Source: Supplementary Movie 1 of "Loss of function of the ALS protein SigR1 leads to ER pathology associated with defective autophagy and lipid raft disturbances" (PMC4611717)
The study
The authors reduce Sigma receptor 1 (SigR1), an ER chaperone, with shRNA in cultured cell lines and test what this does to ER structure, autophagy, vesicle trafficking, lipid rafts and calcium signalling.

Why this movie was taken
It follows autophagosomes live in mouse NIH-3T3 fibroblasts stably expressing LC3, an autophagosome marker, fused to both a red protein (mCherry, called RFP in the paper) and GFP. Structures carrying both signals look yellow; GFP signal is lost upon degradation after fusion with lysosomes, so red without green marks that later stage. Left panel: control shRNA; right panel: SigR1 shRNA (vector without RFP tag). About 48 h after transfection, cells were treated with bafilomycin A (20 nM, 3 h) to block fusion; imaging followed its removal, reportedly about 1 h later, though the exact relation to clock zero is unsure. Widefield fluorescence, one frame per min; printed clock (h:min:s) runs 00:00:00 to 01:30:00. Scale bar 10 µm.

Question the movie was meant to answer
How do the green and red LC3 signals, and their overlap, behave over time in control and SigR1 shRNA cells?

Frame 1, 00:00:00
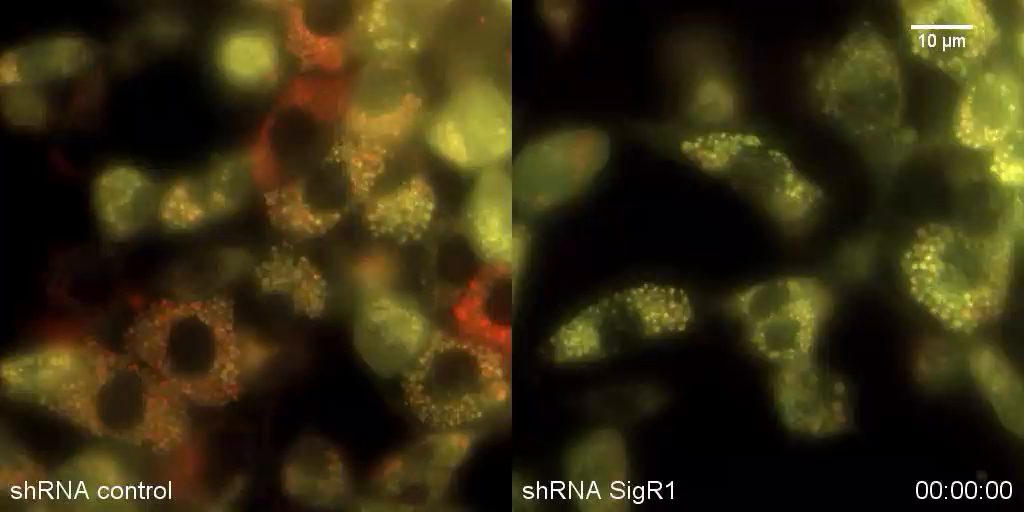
These fibroblasts are carrying a backlog of autophagosomes, the double-membraned vesicles that enclose cytoplasm for disposal. LC3 is lipidated onto the forming membranes, so the tandem reporter gathers there as puncta. Normally an autophagosome fuses with acidic lysosomes, where GFP is quenched and degraded while the hardier mCherry persists. Bafilomycin A inhibits the lysosomal proton pump, so it prevents acidification as well as hindering fusion, and vesicles carrying both signals pile up. Its removal sets up a test of whether cells can clear that backlog, and whether they need SigR1, an ER chaperone, to do so.

In both conditions, many cells hold dense puncta packed around a dark nucleus, mostly with both signals, as expected after the block. Control cells already vary: several have mCherry-dominated puncta, and a few show strong mCherry with little GFP throughout the cytoplasm. SigR1-depleted cells keep GFP in nearly all puncta, with only scattered mCherry-leaning ones. Control cells may have begun maturing autophagosomes before the clock started, but differing reporter levels, or an RFP tag on the control vector if it has one, could also contribute. Smooth signal in some cells is probably unlipidated LC3 or out-of-focus light. One frame cannot show flux; the coming change in GFP relative to mCherry can.

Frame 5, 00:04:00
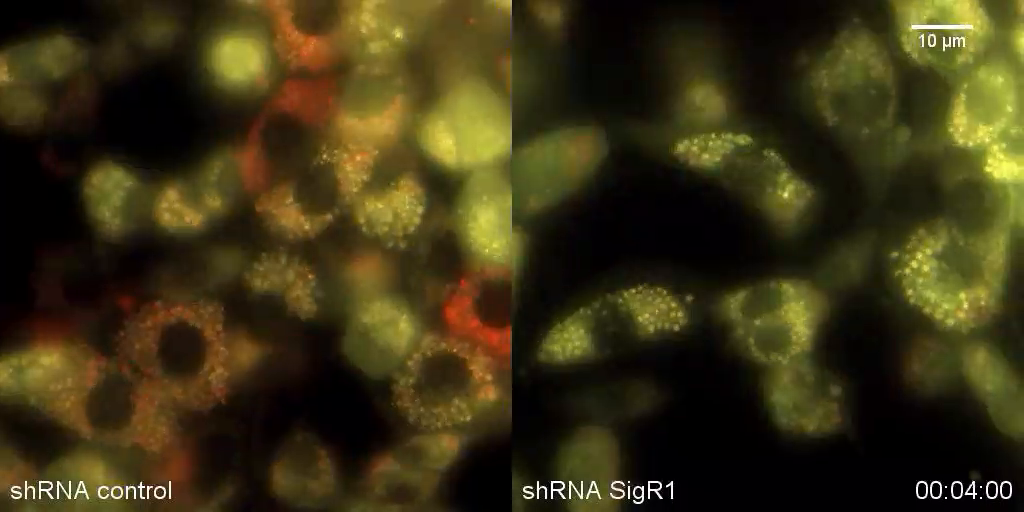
Neither population visibly clears its backlog in these four minutes. In control cells, the puncta around the nuclei keep roughly the same balance of GFP and mCherry, and the cells that began with mostly mCherry still look that way. SigR1-depleted cells likewise keep dense puncta carrying both signals, with no clear loss of GFP. The cells in each panel shift together by about half a micrometre, so this is drift rather than migration, and the puncta largely stay within their perinuclear clusters.

The steady balance suggests that few vesicles are newly becoming strongly acidic. It does not exclude partial acidification: in fixed human cells, EGFP was still visible at pH 5.5–6.5 (PMC4207750), so complete GFP loss probably marks a late stage. The proton pump may also remain partly inhibited after the drug's removal, though nothing here measures that. The difference between conditions is therefore still the one present at the start, and says nothing yet about their clearance rates.

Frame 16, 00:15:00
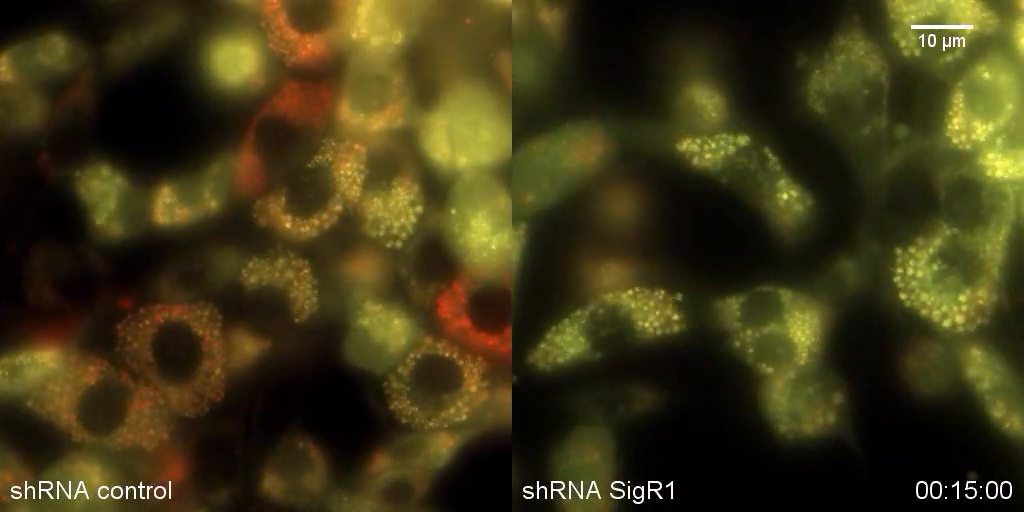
Both populations still hold most of their autophagosome backlog. In control cells the perinuclear puncta now stand out as separate round vesicles, and GFP-retaining and mCherry-leaning ones sit side by side in the same cytoplasm. Such a mix would fit vesicles maturing individually rather than a whole cell switching at once, but much of it was already there at the start. Roughly one control punctum in six carries at least 1.5 times more mCherry than GFP signal on the movie's display scale, little more than at the start, so there is no clear wave of new conversion. The strongly mCherry-dominated cells remain so.

SigR1-depleted cells keep GFP in nearly all their puncta, with only about one in a hundred reaching that ratio. Those in the large rounded cell and the elongated cells look more distinct, with mCherry-leaning ones along the rounded cell's margin, as at the start. Their apparent diameter, close to 0.9 µm in the rounded cell and limited by blur, has not grown. Better focus therefore explains the crisper vesicles more simply than swelling or fusion between them. Persistent GFP cannot yet be assigned to SigR1 loss, because lysosomal acidification may still be recovering in both conditions.

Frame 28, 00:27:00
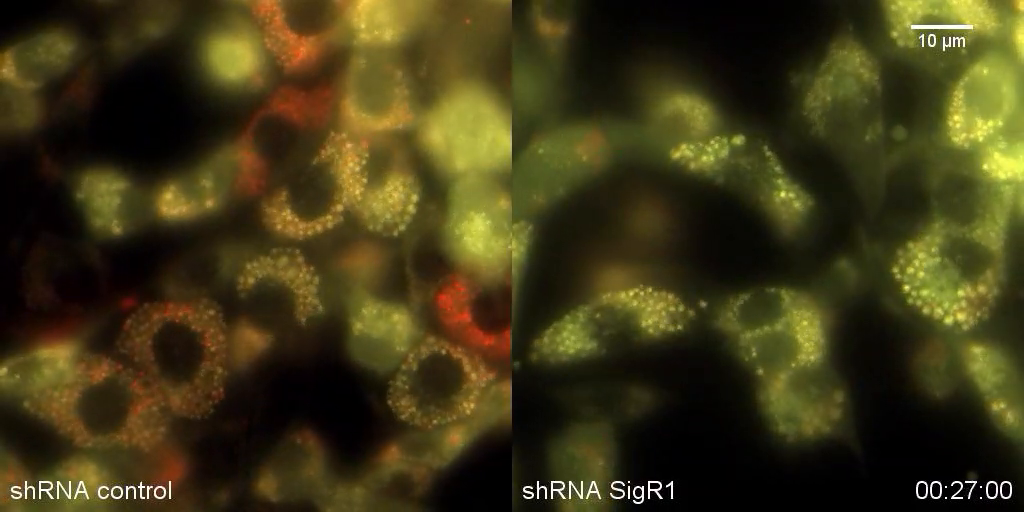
Autophagosome clearance is still not under way in either population at a rate this reporter reveals. Control cells keep their mix of GFP-retaining and mCherry-leaning vesicles, and the cells with a crescent of puncta beside the nucleus hold nearly the same mCherry-to-GFP balance as before, without the mCherry-ward shift that a wave of acidification would give. The strongly mCherry-dominated control cells were already in that state at the start, so they are not evidence of recovery during the movie.

SigR1-depleted cells also retain GFP. Their vesicles shift position within the clusters, and the rounded cell still has a few mCherry-leaning ones at its margin, without clear spread. A largely diffuse cell shows a few small puncta beside its mCherry-rich patch; these could be new autophagosomes, but vesicles moving into focus would look the same. A rounded neighbour between this cell and the upper elongated one is starting to open out, and its vesicles begin to form an arch beside a dark nucleus, probably because the cell is flattening into the focal plane rather than making them anew.

Lingering pump inhibition may still limit both conditions, and ongoing autophagosome formation could mask slow turnover. The baseline difference persists without visibly widening.

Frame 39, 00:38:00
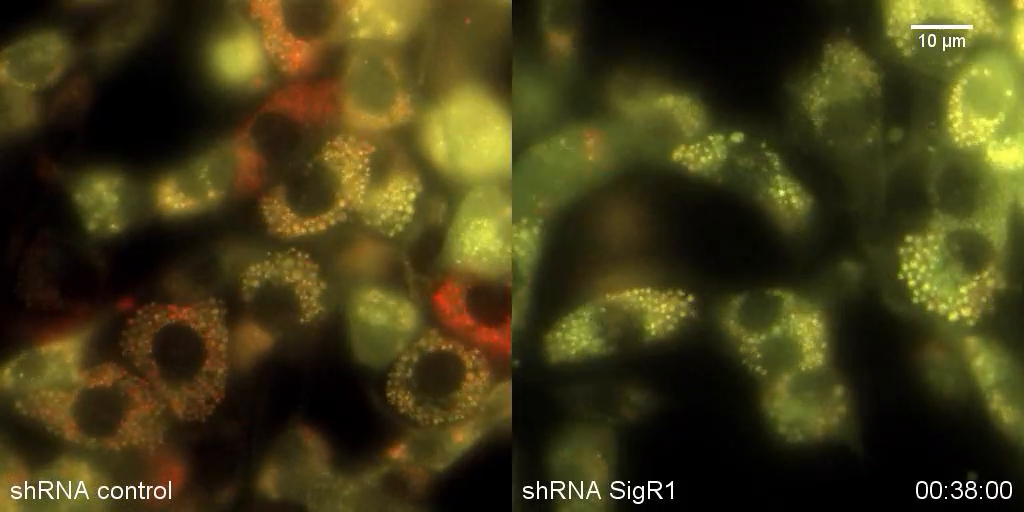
Both populations still keep their autophagosome backlog. In control cells, the rings and crescents of vesicles around the nuclei hold the same mix of GFP-retaining and mCherry-leaning members, and the ringed cell that was most GFP-rich has not shifted toward mCherry. Eleven more minutes without net GFP loss means that few vesicles are becoming strongly acidic, or that new autophagosomes replace those that do.

SigR1-depleted cells also retain GFP. The rounded cell's vesicles look crowded, and its mCherry-leaning ones at the margin are, if anything, slightly less evident, so they show no sign of a conversion wave. The neighbour beside the upper elongated cell has spread further, and its vesicles now arch over the nucleus. These cells can still reshape themselves and carry their perinuclear vesicles along, which shows that the persistent backlog does not reflect a wholly inert population. In the largely diffuse cell, the small puncta persist and a few bright ones now stand out within its mCherry-rich patch. They could be autophagosomes gathering near older degradative compartments, although focus could also reveal them. That patch suggests some earlier degradation in this cell, but transient transfection may have left it undepleted. The difference between conditions remains essentially the starting one.

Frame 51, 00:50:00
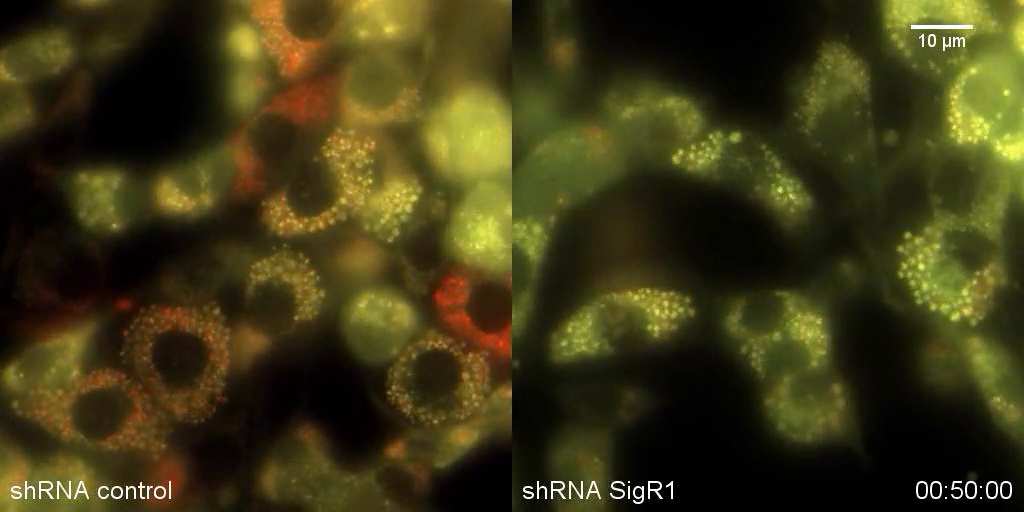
A rounded control cell with smooth reporter signal probably divides during this interval, while the vesicle-filled cells around it still hold their autophagosomes. It stays compact until about 00:40, elongates over the next three to four minutes and is pinched into two bodies by about 00:46, as in cytokinesis, although it lies out of focus. Its lack of obvious puncta would fit mitosis, when autophagosome synthesis is repressed in other cells (PMC7138195), but blur could hide vesicles.

In the other control cells, the crescents and rings keep intermixed GFP-retaining and mCherry-leaning vesicles, and no cell moves steadily toward mCherry. In one strongly mCherry-dominated cell, the signal beside the nucleus gathers into a rounder lobe with brighter spots. That probably reflects rearrangement of older degradative compartments or a change in cell shape, since the GFP there was already low.

SigR1-depleted cells also retain GFP. Vesicles in the elongated cells remain well separated but are not measurably larger, so swelling is not supported. The rounded cell's mCherry-leaning vesicles are slightly more evident again, while the diffuse cell's mCherry-rich patch has faded. These opposite changes fit movement through focus better than maturation or its reversal. SigR1-depleted cells remain more GFP-rich, but the gap is not clearly widening.

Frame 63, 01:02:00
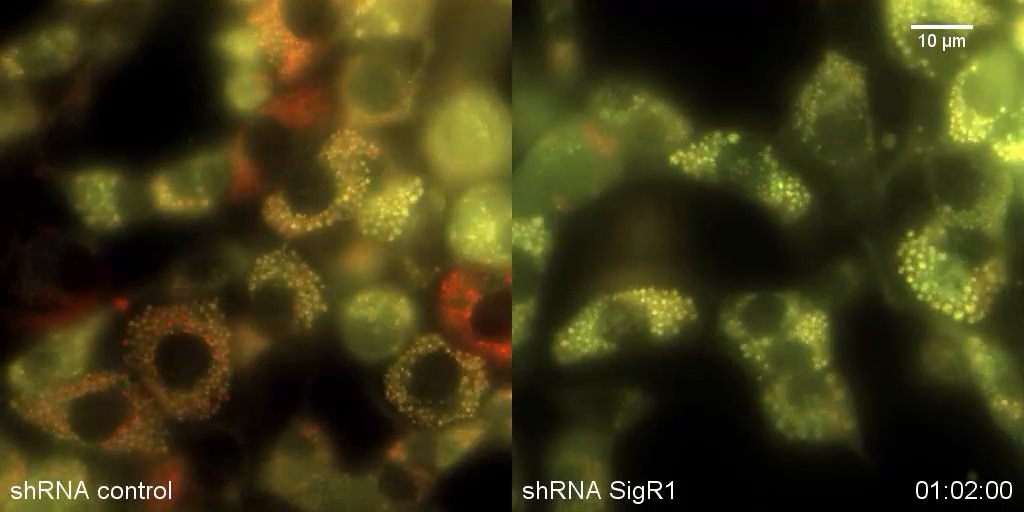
Control cells rearrange their autophagosomes over these twelve minutes, but show no sustained switch from GFP-retaining to mCherry-dominated vesicles. In the large crescent cell the upper arm narrows and fewer vesicles are sharp, with both signals thinning together. Acidification should remove GFP first and leave mCherry behind, so a change in cell shape or focus explains this better than maturation. A few mCherry-leaning vesicles stand out at that arm's edge, but similar ones were there before. The neighbouring cell keeps a compact, GFP-rich cluster. In the strongly mCherry-dominated cell, the rounded lobe noted earlier broadens and its outline loosens, yet a narrow dim cleft still separates it from the rest of the signal, as if the compartments rearrange around some unlabelled structure or a fold in the cell. The two bodies from the probable division stay side by side.

SigR1-depleted cells still hold crowded, GFP-retaining vesicles. Slightly more mCherry-leaning puncta are visible in the lower part of the two-lobed cell; this could be limited maturation, but focus is an equal explanation. The rounded cell's mCherry-leaning margin weakens instead, and the diffuse cell's mCherry patch is distinct again. Without a shared direction, these local changes do not amount to clearance, and the starting difference between conditions persists.

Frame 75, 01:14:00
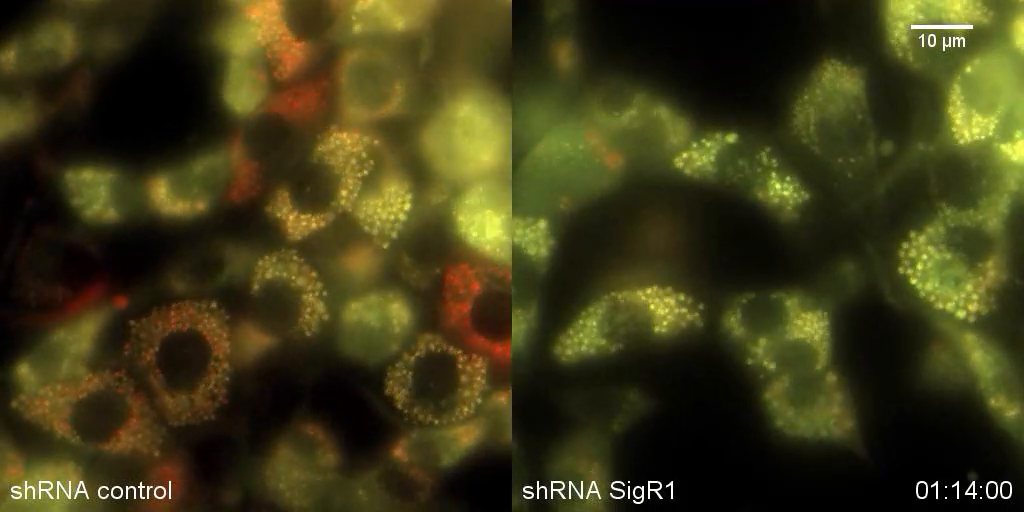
Control cells redistribute their autophagosomes without visibly converting them. The large crescent cell gathers its vesicles into an upper and a lower group joined by a thinning bridge, while the neighbouring cell's elongated cluster rounds up over several minutes. Both keep GFP with mCherry, so vesicle transport or a change in cell shape, rather than degradation, probably drives this. The mCherry-leaning spots at the crescent's upper edge become less distinct instead of spreading, and the ringed cells keep their mixture. The strongly mCherry-dominated cell stays so.

SigR1-depleted cells also retain GFP in their vesicles. In the two-lobed cell, the mCherry-leaning puncta noted earlier have spread little, which weakens the case for progressive maturation there. In the diffuse cell, the mCherry patch draws together into a compact, brighter spot at the cell's margin, as older degradative compartments might when they cluster, while GFP elsewhere in the cell is unchanged in pattern.

Across both conditions the balance has crept toward GFP since the start, in smooth cytoplasm as well as vesicles. mCherry bleaching or changing reporter levels would explain that better than any event inside vesicles. Slow pump recovery or replacement by new autophagosomes could still hide turnover, but the difference between conditions remains the initial one.

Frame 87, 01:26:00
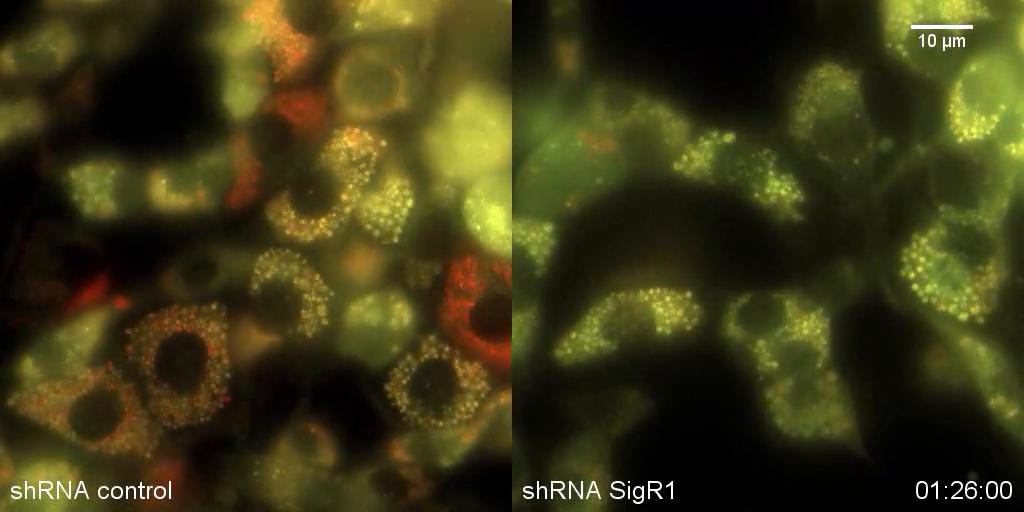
Control cells keep moving their autophagosomes around without visibly consuming them. In the large crescent cell the lower group spreads along the nucleus and rejoins the upper one, so the split noted earlier was temporary. This probably reflects transport of vesicles or a change in cell shape. mCherry-leaning spots gradually become distinct again at its upper edge, which could be limited maturation, but they have come and gone before while most vesicles kept GFP. The neighbouring cluster stays compact and GFP-rich, and the ringed cells keep their mixture; in one, the vesicles on one side of the nucleus still lean more toward mCherry than the rest, as they did earlier.

SigR1-depleted cells still hold vesicles carrying GFP, and the mCherry-leaning puncta in the two-lobed cell become fewer, the opposite of progressive maturation, though mCherry bleaching and focus could contribute. The diffuse cell's compact mCherry spot loosens into a broader patch while its total excess of mCherry falls only slightly, so the compartments have mainly spread out rather than disappeared.

Near the end of the movie, the clearest contrast is still the one present at the start. These frames do not show faster clearance in control cells; a difference in clearance could have arisen before the clock began.

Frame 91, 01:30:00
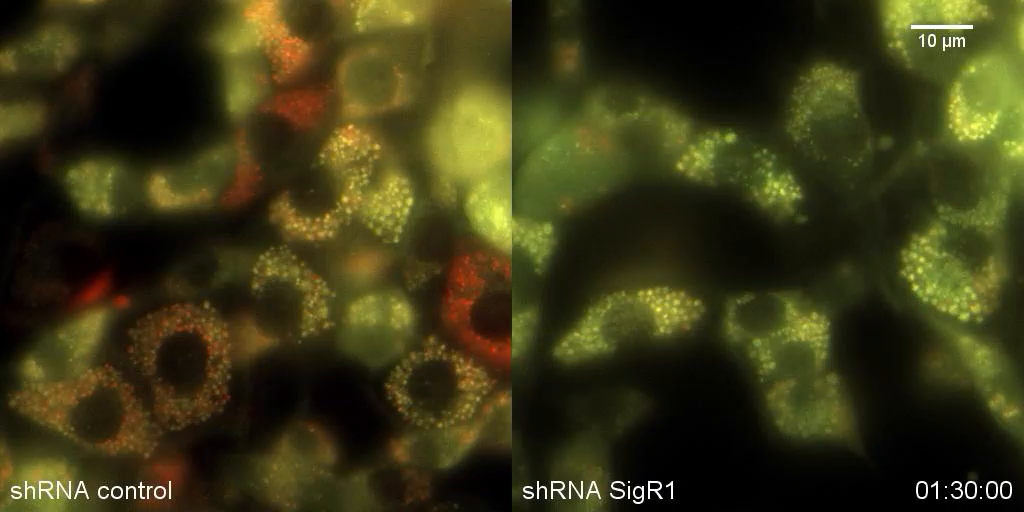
Both populations end the movie with most of their autophagosomes unconverted. In the control crescent cell, mCherry-leaning vesicles remain on the lower arm and upper edge, but they have not increased in these last four minutes; those at the upper edge are slightly less distinct. The arm joining the two groups thins again in the last minute, which transport, shape change or focus could produce. Its neighbour stays GFP-rich, and the ringed cells keep their mixture.

SigR1-depleted cells still hold vesicles carrying both signals, with only scattered mCherry-leaning ones in the rounded and two-lobed cells.

Over 90 minutes, then, roughly 12–18% of resolvable control puncta carry at least 1.5 times more mCherry than GFP signal on the display scale, against about 1% or fewer in SigR1-depleted cells, and neither share rises steadily. The overall mCherry-to-GFP ratio instead falls by about a tenth in both, including in smooth cytoplasm, which suggests bleaching or changing reporter levels and could conceal a little maturation. The contrast fits impaired autophagosome maturation without SigR1 only if it arose before the clock began. Unequal reporter levels or a tagged control vector could also produce it, and lingering pump inhibition or new autophagosome formation could hide turnover in both.

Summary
Cells deliver cytoplasm for degradation by enclosing it in autophagosomes and fusing these with acidic lysosomes. LC3 marks the vesicles; acidity quenches GFP while mCherry persists, so loss of GFP reports maturation. Bafilomycin blocks the proton pump and fusion, leaving a backlog.

At 00:00 both populations hold dense perinuclear vesicles, mostly with both signals. Control cells already include mCherry-leaning vesicles and a few strongly mCherry-dominated cells, whereas SigR1-depleted cells retain GFP almost everywhere. By 00:15 individual vesicles are more distinct, mainly through better focus, without measurable enlargement. From 00:15 to 00:50 neither population loses GFP steadily, while one SigR1-panel cell spreads and a rounded control cell probably divides (about 00:40–00:46). Between 00:50 and 01:30 the large control crescent cell thins and re-forms the bridge between its vesicle groups, which is probably transport or shape change; its mCherry-leaning vesicles come and go without accumulating. SigR1-depleted cells end with GFP-retaining vesicles. Over the whole movie the mCherry-to-GFP ratio falls by about a tenth in both panels, the opposite of maturation. Lingering pump inhibition or ongoing autophagosome formation could hide turnover in both.

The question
The movie answers partly. GFP and mCherry largely overlap in both conditions throughout. In ten frames from 00:00 to 01:30, about 12–18% of resolvable control puncta carry at least 1.5 times more mCherry than GFP signal on the display scale, against about 1% or fewer in SigR1-depleted cells. Neither share rises steadily, so the movie does not show autophagosomes maturing faster in control cells. The persistent GFP in SigR1-depleted cells is consistent with impaired fusion or acidification, but the difference would have to have arisen before the clock began. Unequal reporter expression, or an RFP tag on the control vector if present, could also contribute. The drift toward GFP affects smooth cytoplasm as well as vesicles, so it probably reflects mCherry bleaching or changing reporter levels, and it could mask slight maturation. EGFP also remained visible at pH 5.5–6.5 in fixed human cells (PMC4207750), so partial acidification could be missed. Following the GFP/mCherry ratio of single vesicles from the moment of washout, with bleaching controls, would be needed.

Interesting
First, GFP-retaining and mCherry-leaning vesicles coexist within single control cells, clearly at 00:15 and 01:30. Vesicles may mature individually, depending on which lysosome they meet. I am fairly sure of the mixture, less of the cause; tracking single vesicles with a lysosomal marker and a pH probe would test it.

Second, a rounded control cell with smooth reporter signal and no obvious puncta elongates and pinches into two bodies at about 00:40–00:46. It probably divides; autophagosome synthesis is repressed during mitosis in other cells (PMC7138195), which could leave it without the backlog its neighbours carry. I am fairly confident of the division and unsure of the missing vesicles, since the cell is out of focus; a DNA marker and confocal stacks would settle both.

Third, the strongly mCherry-dominated control cells stay that way while neighbours keep GFP. They may have had higher degradative flux or escaped the block, but their partly diffuse mCherry could instead come from a tagged vector or unequal expression. I am confident of the persistence only; an untagged control vector, LysoTracker and renewed bafilomycin would separate these explanations.

